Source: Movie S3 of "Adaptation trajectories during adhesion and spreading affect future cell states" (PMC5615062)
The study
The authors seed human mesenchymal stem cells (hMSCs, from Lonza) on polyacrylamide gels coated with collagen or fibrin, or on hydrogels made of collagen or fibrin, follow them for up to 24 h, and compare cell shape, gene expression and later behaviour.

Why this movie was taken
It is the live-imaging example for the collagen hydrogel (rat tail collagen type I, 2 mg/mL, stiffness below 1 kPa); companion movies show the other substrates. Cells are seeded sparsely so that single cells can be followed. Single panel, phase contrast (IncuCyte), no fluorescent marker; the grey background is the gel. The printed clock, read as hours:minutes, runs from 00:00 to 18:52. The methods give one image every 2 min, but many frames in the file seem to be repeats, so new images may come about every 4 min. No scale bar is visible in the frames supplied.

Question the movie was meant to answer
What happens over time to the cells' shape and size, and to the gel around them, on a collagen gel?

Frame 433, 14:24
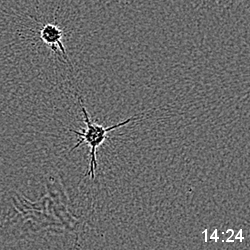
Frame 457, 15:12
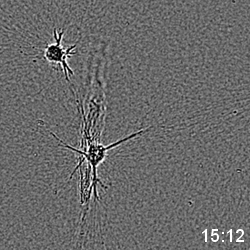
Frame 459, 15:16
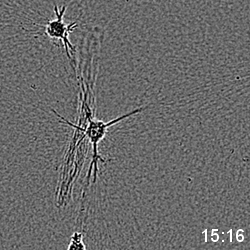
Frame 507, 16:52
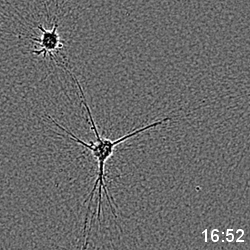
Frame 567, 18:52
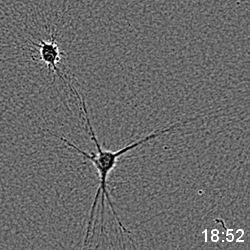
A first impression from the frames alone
When the link gives way, the cells spring back almost to their starting spacing although the fibre tract remains. Read from the sheets, the centre-to-centre spacing falls in steps over about 15 h by nearly a cell diameter. Between about 15:36 and 16:20 it recovers most of that, ending close to its value at 00:00, and it then stays constant. The streaks and strand nevertheless persist. Displacement thus seems largely recoverable while fibre orientation is retained, two kinds of matrix memory that can separate. The earlier notes reported the recoil but not that it nearly cancels the whole approach. The upper cell does not return to the same relative position, because it also shifts sideways.

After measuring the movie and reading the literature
Cell spacing recovers; the gel's deformation mostly does not
In the one cell pair measured, a stem cell let go of the strand leading to its neighbour and the two regained roughly their starting separation for about 20 minutes, while the collagen between them stayed narrowed and stretched.

What could not be tested comes first: nothing here removes cell force, gel above the upper cell is out of view, control tracking in other movies failed, and this is one event in one pair.

Two human stem cells on a soft collagen gel draw closer, become joined by a strand, and separate when the upper cell withdraws its process. The first reader saw the spacing nearly return to its starting value and proposed that displacement is recoverable while fibre orientation is kept.

The spacing claim holds. Centres are 125 px apart at the start, about 111 px at 15:08-15:24 and 125 px by 16:08; a second tracker ends 1-3 px short. Even the relative vector returns to within about 3 px until 16:32, contrary to the reader. Most separation falls in the 20 minutes around and after the process leaves the strand at 15:48-15:54, though about 2 px precede it. The approach was not stepwise over 15 h: most came in the first 3 h while the cells were round.

The gel tells a different story. Its grain is trackable in in-focus frames and converges on both cells early. During separation, gel left of and below the upper cell moves back with it, while gel to the right barely moves. In the corridor, off the strand, only 13-19% of displacement since 0:20 is undone; near the upper cell it is 41%. Corridor area rises by 0.02-0.05 but stays near 0.73 of the original, width near 0.6, and length along the axis increases to 1.17-1.25. The gel therefore did not return to its starting state. The match in spacing also depends on a central cell that had shifted about 7 px. I read it as coincidence.

The return is transient: at 16:32-16:52 the upper cell moves about 10 px down again with nearby gel as its top processes shorten. Active pulling probably contributed; it cannot be separated from passive relaxation. Whether the retained deformation is plastic or simply still held by force is untested, since both cells keep pulling.

The streak persists (coherence about 0.35 against 0.08 before 14:00) but includes the central cell's process, so retained collagen orientation is inferred.

The source paper does not report this in the text or figures examined. Incomplete recovery with persistent bundles between cell pairs is established (PMC5635002), as is partial recoverability around single cells (PMC6472805). What remains is one spontaneous example and a caution: in this pair, spacing was a poor proxy for gel recovery.

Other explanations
A. Tug-of-war: top processes of the upper cell pull it away when the lower one lets go. For: top processes are present through the separation and shorten at about 16:34-16:52, when cell and nearby gel move down again; 0.63-0.76 of the corridor movement made during separation is undone by 17:00; near-cell gel overshoots its 14:00 position. Against: nothing decisive; gel above is out of view. Contributing ~60%, sole cause ~20%.
B. Spring-back to the starting state (reader's reading). For: spacing and nearly the vector return; near-cell gel recovers 0.41. Against: corridor recovery 0.13-0.19, area ~27% down, axial stretch increasing. ~4%.
C. Upper cell crawls back over fixed gel. For: cell moves more than the gel, and right-hand gel barely moves. Against: left-hand gel moves with it. Sole cause ~5%.
D. Drift, focus or centroid artefact. Against: spacing within one frame is immune to stage drift and two trackers agree on fall and rise, though not on minimum or exact end value. <2%.
E. The persistent streak is cell process rather than collagen. Not excluded for the strand.

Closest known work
Nearest: PMC5635002 (opened, passages): MDA-MB-231 cell pairs form collagen bundles; after cytochalasin D the bundles relax only partly, residual strain remains and permanent bundles become commoner with maturation time. Same: cell pair, collagen, incomplete recovery, persistent tract. Differs: forces abolished by drug, in 3D, over many pairs. Left as new: only that a single spontaneous process release by an hMSC on a gel shows cell spacing recovering without the gel doing so.
PMC6472805 (opened, passages): recoverable against plastic displacement (recoverability index) after decellularization. Same principle; whole-force release, no pair event.
PMC6414652 (opened, passages): adhesion failure gives matrix recoil and cell translocation in synthetic aligned fibres. Same: detachment followed by movement with the matrix. Differs: trailing edge, synthetic matrix.
PMC2691583 (abstract in search only, not opened): strain-induced alignment in collagen gels.

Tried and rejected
Energy-centroid tracking, biased by protrusions; kept as a cross-check on dark-body centroids. Direct grain matching over hours: indistinct peaks, sometimes disagreeing with chained tracks; short-lag chaining used instead. On-axis gel points: contaminated by the strand; replaced by off-axis points. Gel above the upper cell: too few matches. Grain tracking in S1 and S4: failed. My first draft's idea that recoverability falls with age of deformation: dropped, since the fractions share one numerator and the cells never stop pulling.

